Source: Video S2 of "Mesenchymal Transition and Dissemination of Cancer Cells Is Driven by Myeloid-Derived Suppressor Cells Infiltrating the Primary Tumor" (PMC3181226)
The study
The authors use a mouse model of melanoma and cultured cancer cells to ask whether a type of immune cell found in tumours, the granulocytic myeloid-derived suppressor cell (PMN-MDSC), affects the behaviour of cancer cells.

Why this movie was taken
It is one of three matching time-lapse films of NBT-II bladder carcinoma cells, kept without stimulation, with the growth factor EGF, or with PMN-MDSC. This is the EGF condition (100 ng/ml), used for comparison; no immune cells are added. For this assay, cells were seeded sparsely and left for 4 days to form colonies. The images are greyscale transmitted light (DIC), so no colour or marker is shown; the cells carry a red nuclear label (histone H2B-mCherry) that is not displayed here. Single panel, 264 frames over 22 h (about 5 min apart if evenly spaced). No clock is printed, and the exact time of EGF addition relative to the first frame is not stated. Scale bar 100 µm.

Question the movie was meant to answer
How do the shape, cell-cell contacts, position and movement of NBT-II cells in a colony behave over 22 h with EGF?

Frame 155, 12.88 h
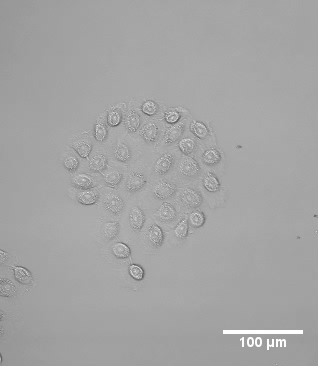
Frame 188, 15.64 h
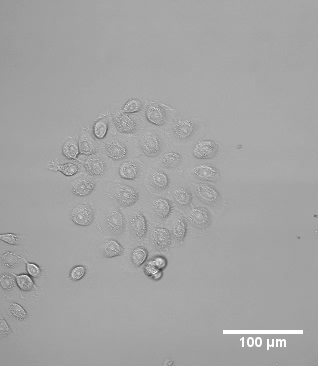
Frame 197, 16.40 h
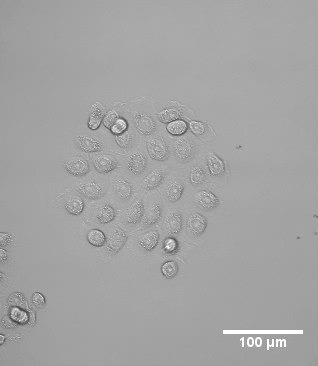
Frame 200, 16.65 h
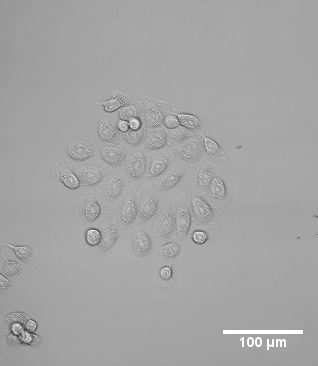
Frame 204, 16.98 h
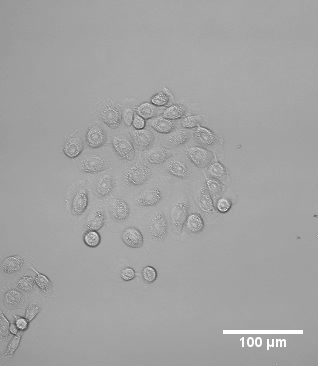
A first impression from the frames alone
Departures occur almost only on the side facing another cell group. Frames: excursions from about 12.4 h, the single leavers at 13–15.6 h and the stream at about 19.7–20.5 h leave mainly through the lower or lower-left margin. At least several merge with the neighbouring group, and cells also arrive from that side. The upper margin produces no lasting outlier although cells there move as fast. A rotating colony carries different cells past the exit site, so the bias belongs to the location rather than to one lineage. Inference: attraction between groups, matrix trails left by earlier migrants, or a substrate asymmetry. With one neighbour and one colony, chance or local substrate cannot be excluded.

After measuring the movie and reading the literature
Cells leave one side; some loop back
In this one colony of bladder cancer cells given EGF, cells break away almost only at the bottom and lower-left; of ten followed, five curved back home, three reached the neighbouring group, one left the picture and one was still out at the end, so attraction to the neighbours is neither shown nor excluded.

What cannot be tested comes first: there is one EGF colony with one visible neighbour and no isolated EGF colony, so the cause of the bias cannot be settled here.

The bias itself is real in this movie. Counting everything that reaches more than 37 um beyond the colony core at frames 149-264, 123 of 142 object-frames lie in the lower and lower-left sectors and 14 in the three upper ones. These are repeats of few cells. Cells at the upper margin move as fast as those below. The stage does not drift by more than about a pixel.

What the leavers do is mixed. Of ten excursions followed by eye, five return to their own colony, three reach the left group, one leaves through the bottom edge and one is still out at the end. The early ones mostly return (5 of 6). Of the later ones with a known end, none does (0 of 3). A first version of this report said that most return; a closer view showed that one "returner" was two cells, one of which crossed, so that statement is narrowed to the early leavers. Cells also arrive, one from the left group and one from below the frame.

Free cells do not head consistently for the neighbour: mean cosine +0.20 over 43 steps, single tracks from -0.89 to +0.95, and the mean exit bearing is about 27 degrees away. These are few steps, and an unseen group below the frame could shift the bearing.

The other films speak against a neighbour being necessary. In the unstimulated colony all 11 far outlier object-frames are also lower or lower-left, and the lower tongue starts long before anything shows at its left edge. The PMN-MDSC colony has outliers left, top and bottom, by eye, without a visible neighbour. The agreement of side between the EGF and control films also keeps a fixed set-up direction alive.

My best reading, at 0.45, is linked excursions through one weak or already visited patch of margin. Attraction between groups (0.22) and a matrix trail (0.18) remain open. None of these causes was seen.

The nearest paper I opened describes EGF loosening of epithelial islands with random movement and transient contacts; attraction between cancer clusters is known in 3D gels, and cells turning back at the edge of visited ground in MDCK. The source paper plots tracks for control and PMN-MDSC only, and its other NBT-II figures are fixed colonies. What is left as new is a count of fates and a fixed exit side in one colony, which is modest.

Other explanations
(1) Attraction between groups by secreted factors, 0.22. For: side of neighbour; 3 crossings and one arrival from it; later crossings; an unseen group below could pull the bearing downward (an entry at 169, exit at 241). Against: 5 returns, D6 moves away (cosine -0.89), neighbour-free colonies also shed on one or more sides. (2) Matrix or footprint trail between groups, 0.18. For: loops confined to one patch, repeated route, chain at 236-241. Against: cannot explain the first exit; no trail visible in DIC. (3) Contact bridging by long protrusions, 0.05: tether D2-D3 at 171, long tails at 163-168 and 210-214; but tethers also join home cells and likely sisters (202-206). (4) A fixed direction in the set-up, such as flow, tilt or substrate slope, 0.10. For: in the unstimulated film too all far outliers are lower or lower-left. Against: PMN-MDSC outliers also top and left; cells in the gap travel both ways. (5) Drift or segmentation artefact: effectively excluded (frame-by-frame views).

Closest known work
Nearest: PMC7140442 (passages read): EGF on IAR-20 epithelial islands, random migration, cells moving alone, making transient contacts or in groups; same stimulus and loosening, no exit side or fate counts in the passages read. PMC4607978 (passages read): PC3 clusters in 3D gel meet by protrusions, modelled by a diffusible attractant; same idea, other geometry and days rather than hours. PMC10483614 (passages read): outgrowths toward neighbouring aggregates in 3D, conditioned media attract; not 2D single leavers. PMC8257581 (passages read): MDCK cells leave footprints and turn back at the edge of visited ground; fits loops, but single cells on patterned substrate. PMC9943890 (passages read): free T84 colonies rotate and edge cells reach filopodia to nearby clusters before merging; no detached leavers in what I read. Left as new: only the count of fates and the fixed exit side in this one EGF colony.

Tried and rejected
First drift measure by brightest debris pixel failed; replaced by template matching with an imposed-shift check. First unselected sector count was contaminated by scale-bar halo; replaced. My first statement that D6 returned at 226-229 mixed two cells: on a closer view D6 returned about 222-224 and another cell, D6b, crossed to the left group; "most return" is withdrawn for the whole movie. The uniform-angle p value is not used. The 5 of 6 versus 0 of 3 contrast is post hoc and too small to test. PMN-MDSC film judged by eye only (immune clumps spoil segmentation). The reader's "site, not lineage" argument is only partly accepted: identities were not followed through the colony.

